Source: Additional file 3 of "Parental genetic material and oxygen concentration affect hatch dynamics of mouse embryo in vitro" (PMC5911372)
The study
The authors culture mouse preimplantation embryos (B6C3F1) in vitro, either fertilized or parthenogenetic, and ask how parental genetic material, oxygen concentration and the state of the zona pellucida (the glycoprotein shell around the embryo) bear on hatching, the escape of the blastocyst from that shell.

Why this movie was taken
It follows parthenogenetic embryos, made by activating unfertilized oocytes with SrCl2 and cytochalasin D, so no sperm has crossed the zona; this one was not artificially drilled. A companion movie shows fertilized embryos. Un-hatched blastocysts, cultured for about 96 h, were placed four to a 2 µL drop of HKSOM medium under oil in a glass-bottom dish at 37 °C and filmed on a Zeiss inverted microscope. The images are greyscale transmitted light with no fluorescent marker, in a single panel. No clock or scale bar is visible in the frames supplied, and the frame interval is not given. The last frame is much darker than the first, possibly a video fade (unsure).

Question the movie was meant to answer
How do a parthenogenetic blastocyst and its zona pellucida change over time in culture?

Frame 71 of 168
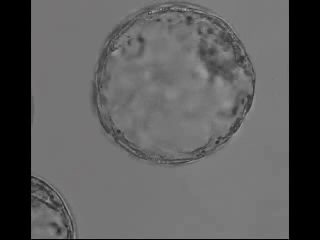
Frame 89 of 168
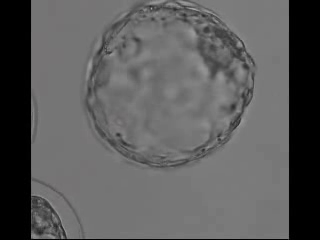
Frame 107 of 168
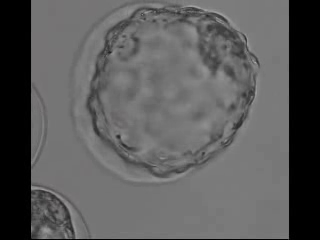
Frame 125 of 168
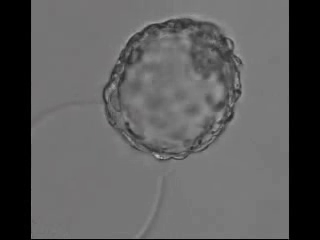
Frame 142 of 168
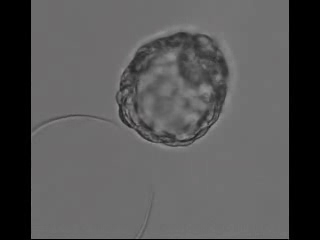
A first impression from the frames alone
The zona slips off slowly, then comes off abruptly like a cap passing the embryo's widest part. Seen: the gap between zona and trophectoderm widens gradually to about frame 107. A few frames later the shell lies mostly beyond the embryo, having moved by roughly half its diameter while the inner cell mass hardly moves. The collapsed neighbour is displaced the same way. Embryo width does not fall before the release. Inference: the slow phase may be expansion pushing the torn rim toward the embryo's equator. Once past it, elastic tightening of the stretched rim would drive the shell off and away. The last step of hatching would then be powered by energy stored in the zona, not by squeezing of the embryo. A dish disturbance or loss of a last attachment could also give the jump.

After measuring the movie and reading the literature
Torn shell slides slowly, then jumps off embryo
In one filmed mouse embryo the torn shell slid off little by little and then came away within two time-lapse steps; a second embryo, whose shell had been drilled, also ended with a sudden exit, but a fertilized one did not, and what drives the jump was not tested.

The tests that would show the cause of the jump could not be run: rim tension, rim position in 3D, true speed, altered zonae. What follows is a confirmed observation with an inferred mechanism.

Seen, in one embryo: the zona opens abruptly at frames 69-71 on the side of the inner cell mass. The embryo's radius grows from 77 to 82 px by 107 while the shell slides to the opposite side. Images are stored twice, so a real step is two file frames. The left-hand gap widens from 7 px at 91 to 12 at 101, 20 at 107 and 38 at 109. By 111 the fitted shell centre has moved about 92 px in two real steps, over half an embryo diameter, while the inner cell mass moved about 2 px.

Counts: an abrupt final exit appears in 2 of 3 embryos followed, one undrilled and one drilled parthenogenetic. The drilled one partly drew back before leaving in one step. The fertilized embryo did not show it, and its shell loosened as it shrank.

A dish disturbance is unlikely but not formally excluded. The neighbour, still until 109, moves about (-21,+15) px in the step to 111 and a left-hand shell (-6,+6). The neighbour lay where the shell arrived, which suggests pushing, but both objects still overlap the fitted circle in projection, and no bystander lay outside the shell's path. In the drilled movie debris moved 1 px and neighbours 3-5 px.

Inferred: a cap slipping past the widest part of an expanded ball. By eye, the shell outline ends near mid-embryo at 107. Several measurements go against a simple version. Radius is almost flat, 81.8 to 82.0 px, while the slip accelerates at 101-107. Shrinkage begins in the same two steps as release (82.0, 81.5, 80.2). The empty shell is not smaller at the jump (about 91 px) and narrows to 76 only over ten later steps, so a visible elastic snap is not supported. A line across the gap at 109 may be a torn edge, leaving a last attachment or further tearing open.

The source paper already reports sudden, quick break-out after expansion, and its two figures with hatching show stills. Large-opening, U-shaped hatching in mouse is described in papers I opened. What is left as new is the order of rupture, slow slip and final jump in one embryo: a modest detail of a known event. Labelled zonae, fast 3D imaging and rim tracking would decide its cause.

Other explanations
1) Dish or stage disturbance, about 10%. For: both other objects in view moved in the same step as the shell, and there is no bystander outside the shell's path in the main movie, so the first reader's refuting test could not be run cleanly. After the jump both still partly overlap the fitted shell circle in projection, so contact is inferred, not seen. Against: embryo and inner cell mass moved only about 2 px while the shell moved about 92; the neighbour lay where the shell arrived; in the drilled movie debris moved 1 px, although neighbours moved 3-5 px. 2) A last attachment gives way or the tear extends, about 25%, not excluded: frame 109 has a line across the gap that may be a torn edge, fold or compression ghost. 3) Embryo shrinkage frees the shell, about 20%: 82.0, 81.5, 80.2 px over 107-111, order unresolved, and in the fertilized movie loosening accompanies shrinkage. Against: the slip had begun without shrinkage. 4) Coarse sampling of a smooth slide: the true speed is unknown. These overlap and can act together.

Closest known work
Nearest: PMC5911372 (opened, source), same sudden break-out attributed to expansion; left as new is only the order rupture, slow slip, final jump measured in one embryo. PMC5383253 (opened, passages): U-shaped hatching through a >25 µm opening in mouse, with time-lapse to complete hatching; no slip mechanics in the passages read. PMC4682972 (opened, passages): U-shaped (large-opening) against 8-shaped hatching in mouse; no final-jump measurement in the passages read. PMC3606362 (opened, search terms not matched). PMC7015891 (not opened, abstract only): hatching site relative to the inner cell mass.

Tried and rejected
Frame-difference jumps as a release detector in the fertilized movie: confounded by stage moves and drift. Post-release circle fits in the drilled movie failed (residual 5-9 px), so shell recoil could not be checked there; its embryo leaves the field, so its size after exit was not measured. Simple embryo fits at 103-107 were contaminated by the zona line and replaced. Fixed-direction widths are contaminated on the shell side: upper-left at 97-109, and slip and horizontal at 107. Left-object edge readout unreliable at 111, replaced by template tracking. Withdrawn from the first version: that the embryo clearly recoils the opposite way, since the (+7,-1) fitted shift mostly reflects left-edge retraction and the inner cell mass moved only (+1,-2).

